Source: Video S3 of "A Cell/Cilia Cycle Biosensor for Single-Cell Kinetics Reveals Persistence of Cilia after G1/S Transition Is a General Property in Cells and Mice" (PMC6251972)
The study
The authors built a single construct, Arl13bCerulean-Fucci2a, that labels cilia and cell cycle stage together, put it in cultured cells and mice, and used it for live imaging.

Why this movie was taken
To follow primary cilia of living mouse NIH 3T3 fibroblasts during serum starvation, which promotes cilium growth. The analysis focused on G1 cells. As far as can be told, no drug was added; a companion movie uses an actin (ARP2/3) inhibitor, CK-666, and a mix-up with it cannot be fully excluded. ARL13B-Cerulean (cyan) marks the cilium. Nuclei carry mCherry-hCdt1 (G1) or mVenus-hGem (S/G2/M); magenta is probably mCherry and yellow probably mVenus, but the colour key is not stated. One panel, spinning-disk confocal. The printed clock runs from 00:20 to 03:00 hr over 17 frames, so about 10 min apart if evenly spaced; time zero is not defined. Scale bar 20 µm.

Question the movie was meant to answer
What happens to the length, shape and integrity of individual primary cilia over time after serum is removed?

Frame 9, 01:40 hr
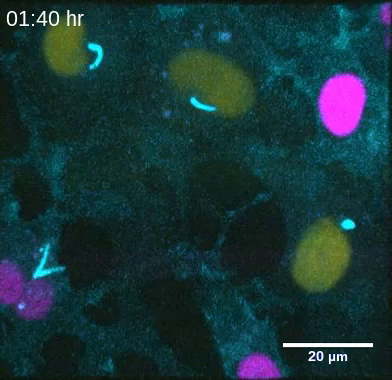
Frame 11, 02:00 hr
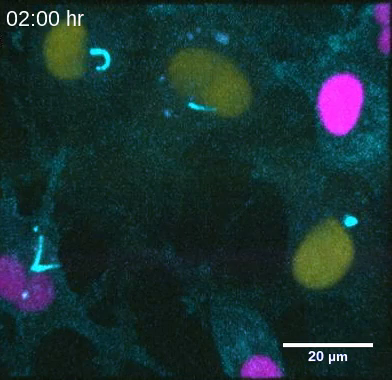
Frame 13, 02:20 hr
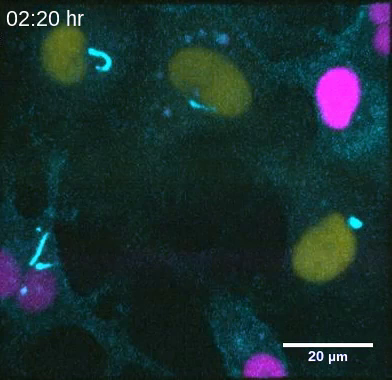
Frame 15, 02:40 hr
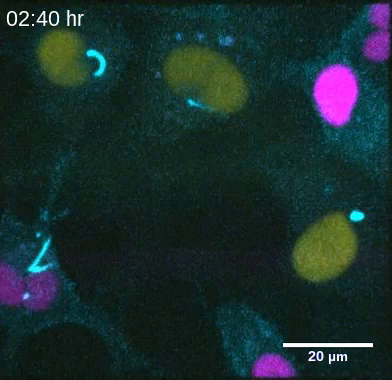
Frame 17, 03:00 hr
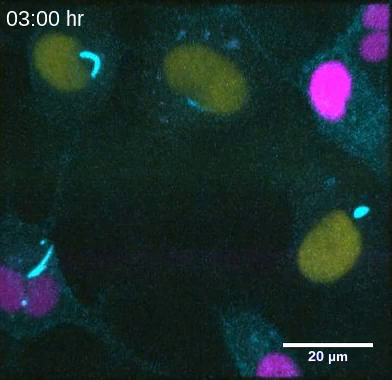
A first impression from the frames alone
An apparently budded tip fragment travels with the cilium for about an hour, so it may be a retained bud or the far end of an intact cilium with an ARL13B-poor neck. Seen: a thickened, hooked tip (about 01:10 to 01:30) is followed by an adjoining spot at 01:40, a faint bridge at 01:50 and a clear gap from 02:00. The spot then stays roughly 2 to 2.6 µm from the tip until 03:00 and shifts as the cell and cilium move, while the shaft keeps about 7 to 8 µm. Established: cilia in other work can shed ARL13B-positive tip membrane with actin involved, and a free vesicle would normally diffuse away within a 10 min interval. Inference: there are three readings, a bud on a thin membrane tether, a bud recaptured on the cell surface, or no scission at all with a narrow, ARL13B-depleted or out-of-plane neck joining a beaded distal segment. The last would also explain the co-movement and the unchanged shaft, and would mean that a gap in ARL13B-Cerulean alone overcounts scission.

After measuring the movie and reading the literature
Shed cilium tip stays beside its cell
In one fibroblast, a bright fragment that seems to pinch off the tip of the cilium stays about 2 micrometres to the side of the new tip in all 7 remaining frames; what holds it there is untested, and the paper's figure suggests this lasts about 15 minutes rather than the hour shown on the movie clock.

What is missing comes first. Whether the fragment was cut off, and what holds it, cannot be tested in this projected, single-reporter movie, and the only other event I could measure does not repeat the close retention (0 of 1).

The case is one cilium in a G1-coloured pair of cells at the left edge. Its tip thickens and hooks to one side (frames 6-8); a spot lies against the shaft at frame 9, is joined to the tip by a strand at frame 10, and is separate from frame 11. It then keeps its brightness and stays 1.7-2.6 µm from the tip in 7 of 7 frames. The first reader saw this correctly.

Three points change the reading. The spot is off the cilium's axis, at 78-108° to the shaft from frame 12, so an intact cilium with a dim neck would need a sharp, mobile kink. The spot's spread relative to the tip (0.46 µm) and to the nuclei (0.52 µm) is nearly the same, so it may simply be carried with the cell. And a lasting strand is undecided: the corrected gap signal is positive in 3 of 7 frames and zero or negative in 4 of 7, while simpler controls put the gap above the local mean in 7 of 7.

In the Video S4 control cell, a spot appears 2.2 µm from the tip, then is 6.3 to 11.0 µm away over the next four frames. It lay almost still for three of these while the tip moved. A fragment can thus linger without following its tip, which suits adhesion but not a tip tether. I put retention of some kind at 65%, split almost evenly between the two.

The source paper's Figure 4A shows this same cilium as a decapitation, with the spot still present in its last panel; I found no comment on that. By eye, its 17, 20 and 45 min panels match frames 6, 7 and 17, which fits 2.5 min per frame, while the movie clock advances 10 min. Frames 11-17 are then 15 or 60 min; the Methods passages read give no interval.

The nearest paper, Stilling 2022, supposes that not all tip vesicles stay attached in NIH3T3 cells, implying that some do. This is therefore one more, unremarked example of a known kind. New are only its measured position and movement, and the time conflict, which the authors could settle.

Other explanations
(a) Intact cilium with an ARL13B-poor neck, about 12%. For: hooked tip at f7-8, steady shaft, residual gap signal. Against: spot at about 90° to the shaft and moved from 1.7 µm behind the tip to 1.0 µm ahead between f9 and f11, needing a sharp mobile kink. Out-of-plane geometry is not testable. (b) Unrelated vesicle passing the tip, about 13%. For: the same cell holds dim puncta and a bright vesicle. Against: hook, contact and bridge come in order. (c) Free vesicle lingering by chance or confined under or between cells, about 10%. For: the Video S4 spot departs from its tip. Against: 7 of 7 frames within 2.7 µm. (d) Duplicated frames: excluded. Late dimming of the cyan background affects the gap tests.

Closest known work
Nearest: PMC8789910, Stilling 2022 (opened): NIH3T3 cilia with vesicles appearing at the tip during fission; 'we hypothesize that not all vesicles remain attached to the cell', which implies that some do. Differs: induced PIP2 synthesis, 5HT6 marker; no tracking of a retained vesicle in the passages read. PMC6251972, the source (opened): the same event in Fig 4A, retention visible but not discussed. PMC6219037, glioma Arl13b:GFP (opened): tips excised, then float away or break up. PMC11724091 (opened at passages): live ectocytosis in Bbs4 KO MEFs; no retention text found. Nager 2017 and Phua 2017 were not found or opened. Left as new: only the measured sideways position and movement of 1 retained fragment, and the figure-versus-clock conflict.

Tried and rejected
Aligned averaging of f11-17 gave a mid-gap plateau of 70-73 against 49-58 on the far side of the spot, which favours a strand; blur-tail subtraction did not make it consistent, so neither is relied on. Step correlations (spot-tip 0.43 in x and 0.75 in y; spot-base -0.51 and 0.80) rest on 6 steps and whole-pixel points. The ridge path length of 5.2-6.6 µm starts partway up the shaft and was not used. The first reader's 'about an hour' is not accepted because the two time bases disagree; 'unchanged shaft means no scission' is not accepted because losing a small tip need not shorten the shaft measurably.

